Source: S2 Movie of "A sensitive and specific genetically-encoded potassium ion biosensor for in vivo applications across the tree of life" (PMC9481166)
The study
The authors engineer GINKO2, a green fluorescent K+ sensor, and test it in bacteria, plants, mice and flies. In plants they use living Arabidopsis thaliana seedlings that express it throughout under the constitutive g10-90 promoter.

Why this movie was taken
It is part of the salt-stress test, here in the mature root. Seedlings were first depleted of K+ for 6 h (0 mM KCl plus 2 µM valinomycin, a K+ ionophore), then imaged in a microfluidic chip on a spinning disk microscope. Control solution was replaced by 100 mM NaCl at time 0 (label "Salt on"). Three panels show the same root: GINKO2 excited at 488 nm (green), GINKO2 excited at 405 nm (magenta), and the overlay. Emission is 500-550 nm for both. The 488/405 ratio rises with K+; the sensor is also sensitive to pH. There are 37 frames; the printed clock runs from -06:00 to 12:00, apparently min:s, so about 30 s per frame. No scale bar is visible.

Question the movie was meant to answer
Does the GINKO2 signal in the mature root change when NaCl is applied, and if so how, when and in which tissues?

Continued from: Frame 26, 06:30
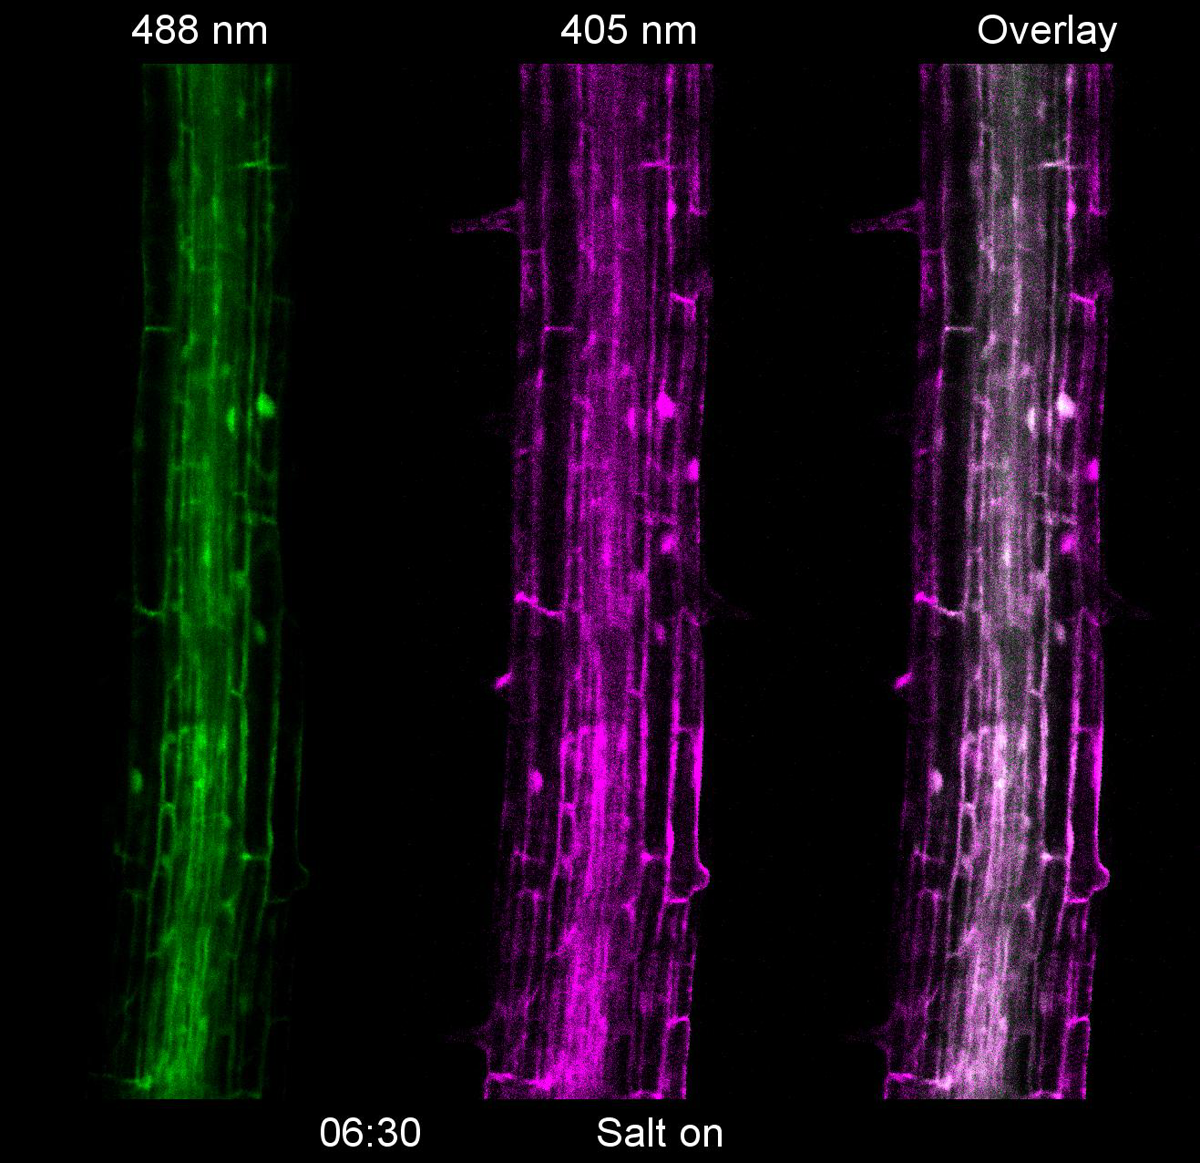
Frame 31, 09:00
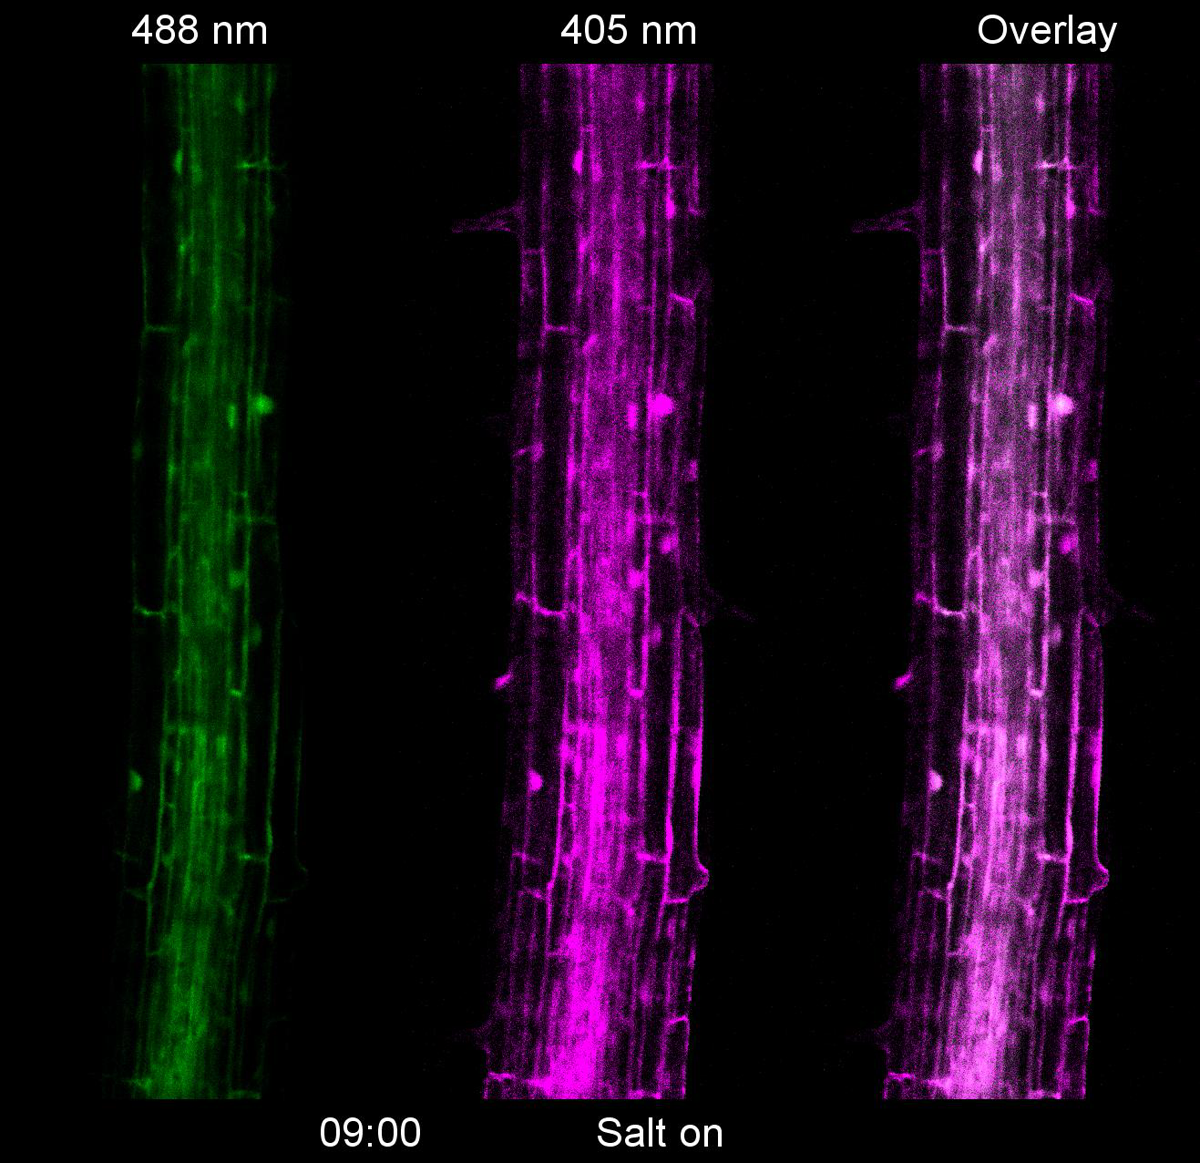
The stele keeps losing GINKO2 ratio, now including the upper core that lagged at 06:30. From 06:30 to 09:00 the vascular ratio falls about 41%, its 488 nm signal fading gradually while 405 nm rises some 23%, with no sudden step, so the inner tissue is still responding as the epidermis holds its low ratio without recovery. The stele retains more 488 nm signal than the hairs and outer flanks, so its shift is still less complete, least of all in the upper core.

This slow decline fits vascular cells gradually losing K+ as salt or depolarisation reaches them. From other work, salt depolarises root cells and opens the outward K+ channel GORK, present in the epidermis (PMC5853517), while SKOR carries K+ toward the xylem (PMC7932800). SKOR could now be releasing K+ from the stele, but that is a guess. Acidification remains possible.

In the outer cells the 405 nm signal has itself been fading since its peak around 03:30 to 04:30. With 488 nm already near the floor, this is probably bleaching or sensor leaving the section, and does not mean that K+ returns. A few nuclei and cell ends beside the stele sharpen at both excitations, probably through movement or refocusing. Cell files hold.

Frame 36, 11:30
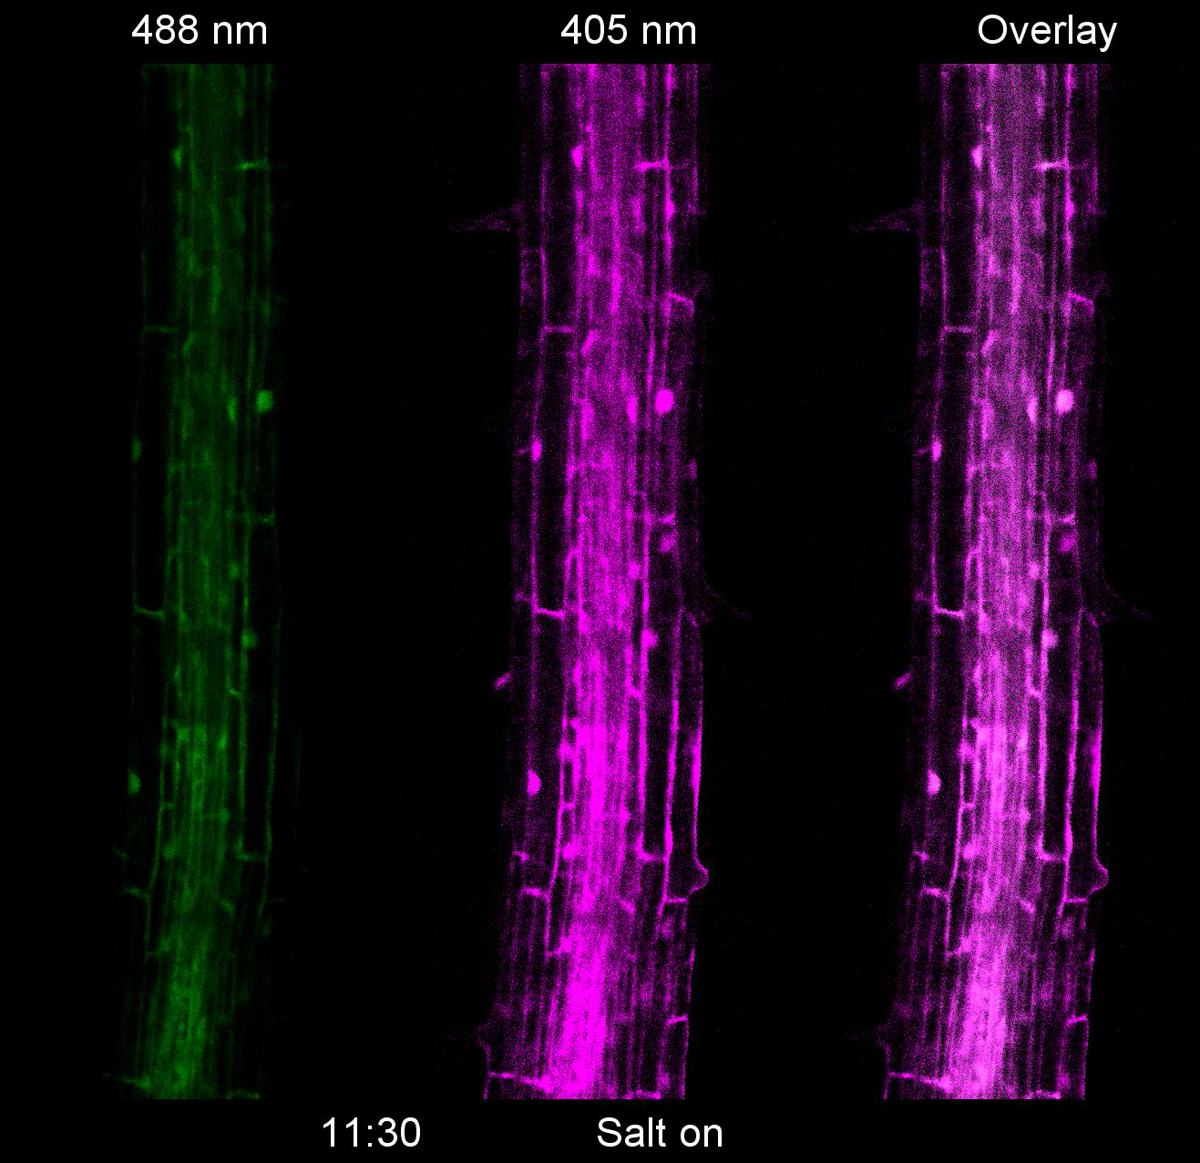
The stele keeps moving toward the low-ratio state, but more slowly, while the epidermis and hairs still show no recovery after 11 minutes in salt. From 09:00 to 11:30 the vascular ratio falls about 31%: 488 nm fades by a quarter and 405 nm still rises by roughly 7%, a rise partly hidden because the brightest vascular cells are at the display limit. Because 405 nm is still climbing, bleaching alone does not explain the fall. The upper core changes most and has nearly caught up with the rest of the stele. Continuing K+ loss remains the likely main cause, with acidification still possible.

The outer cells differ: their ratio sits on its floor while their 405 nm signal keeps dimming, to about half its peak. Bleaching is the simplest reading, though loss of GINKO2 from damaged cells is not excluded.

The nuclei still visible at 488 nm probably hold more GINKO2 in the optical section. They need not hold more K+, since small ions generally pass through nuclear pores. The round nucleus beside the stele becomes more compact and shifts slightly along its file, and another one lower down brightens, so nuclei or focus are still moving. Cell files hold, making the sustained ratio drop hard to attribute to collapse.

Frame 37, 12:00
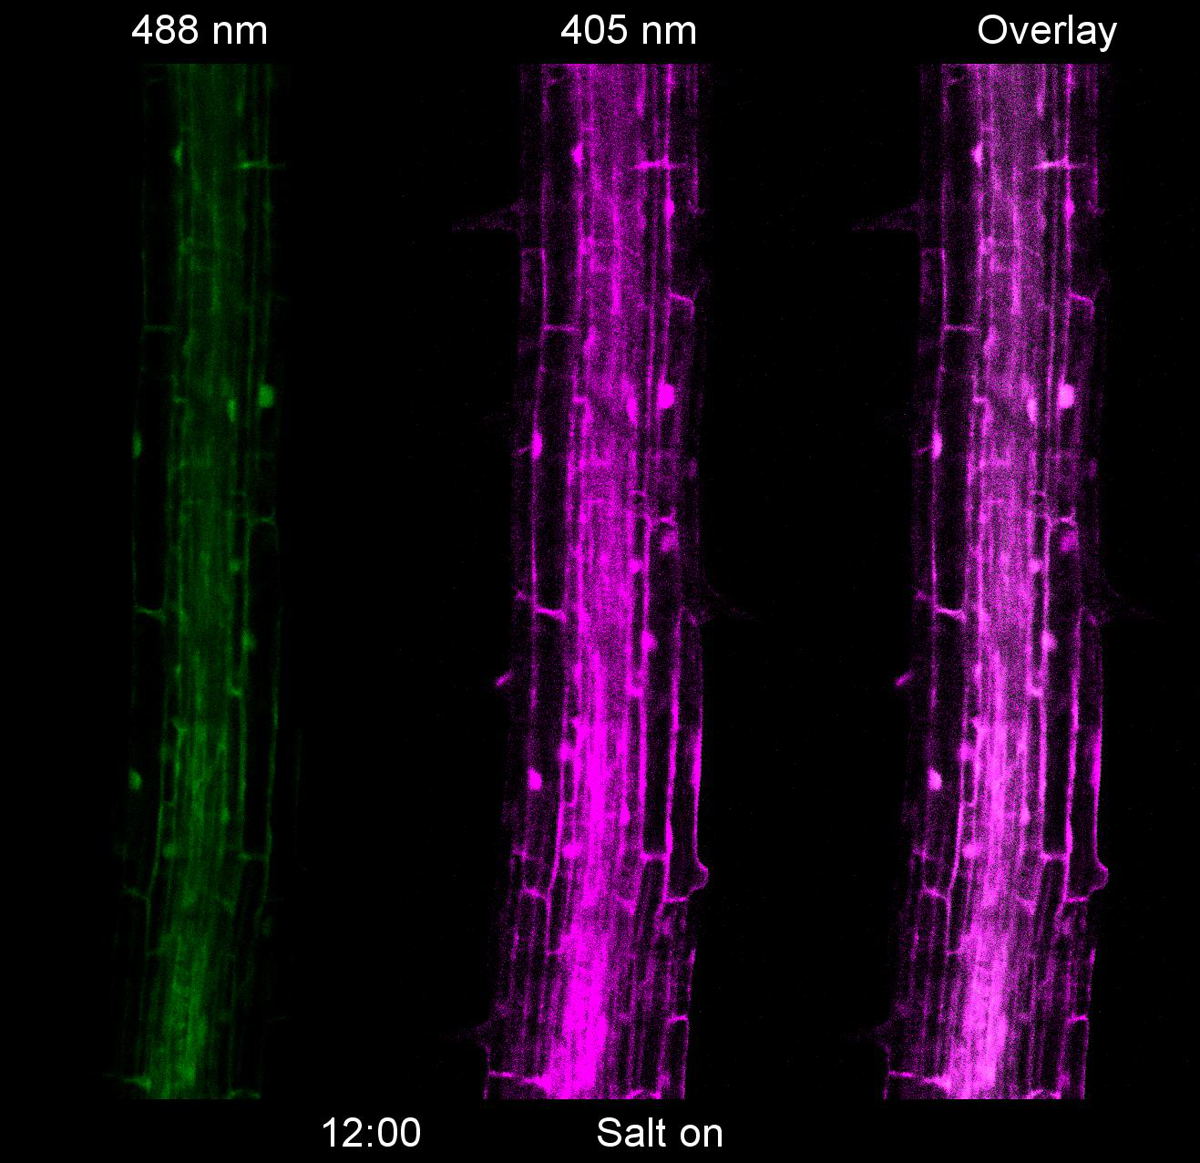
The root stays in its salt-shifted state to the end: over this last half minute no tissue shows a clear further step in the GINKO2 ratio or any recovery. The hairs and epidermis remain nearly dark at 488 nm but visible at 405 nm, while the stele keeps more 488 nm signal, at almost the same ratio along its whole visible length. New end walls and cell corners sharpen in and beside the stele, and several nuclei shift slightly; as these appear mainly at both excitations, a small focal shift, perhaps with nuclear movement, explains them best.

Overall, the mature root responds from outside inward. After a slight narrowing and a brief ratio rise in the stele, the epidermis starts to fall by about 01:30 and drops steeply between 02:00 and 04:00, one flank first. The stele falls below its baseline from about 02:30, halves by about 06:00 and ends near one sixth of its pre-salt ratio. Sustained K+ loss after depolarisation is the likely reading. Any valinomycin left in the membranes could ease that loss, but this is a guess. Without a pH control here, acidification remains possible, and 12 min is too short to exclude later recovery.

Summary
In the mature root, hair-bearing epidermis meets the medium directly, while cortex and endodermis separate it from the stele. GINKO2 reports from the cytosol and nuclei of these K+-depleted cells. From -06:00 to 00:00 the cell files stay intact and the 488/405 ratio creeps upward, more in outer files than in the stele, mainly because 405 nm fades faster; hairs and nuclei fade or appear mostly through focal drift or cytoplasmic movement.

At 00:30 the root narrows slightly, probably through turgor loss, and the stele's ratio rises briefly by about 15%. The outer files start to fall by 01:30. One flank then drops about fourfold between 02:00 and 02:30, the other by 04:00, losing 488 nm signal as 405 nm rises. The stele falls below baseline from about 02:30, halves by about 06:00 and is still slowing toward about one sixth at 12:00. No tissue recovers, and cell files hold. Outside-in K+ loss, probably driven by depolarisation, is the likely reading; cytosolic acidification could contribute or mimic it.

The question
Yes: NaCl lowers the GINKO2 488/405 signal in the mature root. The movie answers when and where fairly clearly, but only partly answers what the change means. The baseline drifts upward, so the fall is not its continuation. At 04:00 the epidermis and hairs are nearly dark at 488 nm but bright at 405 nm, while the stele has lost only about a quarter of its ratio. It has lost three quarters by 09:00, and at 12:00 the low ratio persists, with the stele still less shifted than the epidermis. Opposite changes at the two excitations rule against simple bleaching or defocus as the main cause. The companion root-tip movie shows the same brief rise and long fall. Without pH, osmotic or calibration controls, K+ loss is likely but not proven.

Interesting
1. The epidermis switches abruptly and unevenly, the stele smoothly. One flank changes along its whole visible length within 30 s, its neighbouring inner file much less, and two of its hairs only 30 to 60 s later. Differentiating plant cells can restrict their plasmodesmata (PMC3925825), so K+ may be lost file by file; uneven salt arrival in the chip could also explain it. High confidence in the step, low in the cause. Test with per-cell ratios, a dye tracing salt arrival, and endodermal-barrier mutants.

2. K+-starved cells still show a large ratio fall. Depletion probably left cytosolic K+ above the sensor's floor, perhaps supplied by vacuoles; acidification could instead produce the fall. In other work, long-term salt acidified the epidermis of the differentiation zone (PMC9783886), whereas the vasculature became more alkaline relative to outer layers (PMC9960406), which fits acidification less well in the stele. Low to moderate confidence. Test with in situ calibration, a pH sensor, and *gork* and *skor* mutants.

3. Narrowing and the brief stele ratio rise at 00:30 to 01:00 come before the steep epidermal fall, so water loss and ion loss may be separate steps. The root tip shortens by about 5% and shows a similar rise in its own movie. Moderate confidence in the sequence, low in whether the rise is concentrated K+, alkalinisation or refocusing. Test with iso-osmotic sorbitol and a mock exchange, using z-stacks.

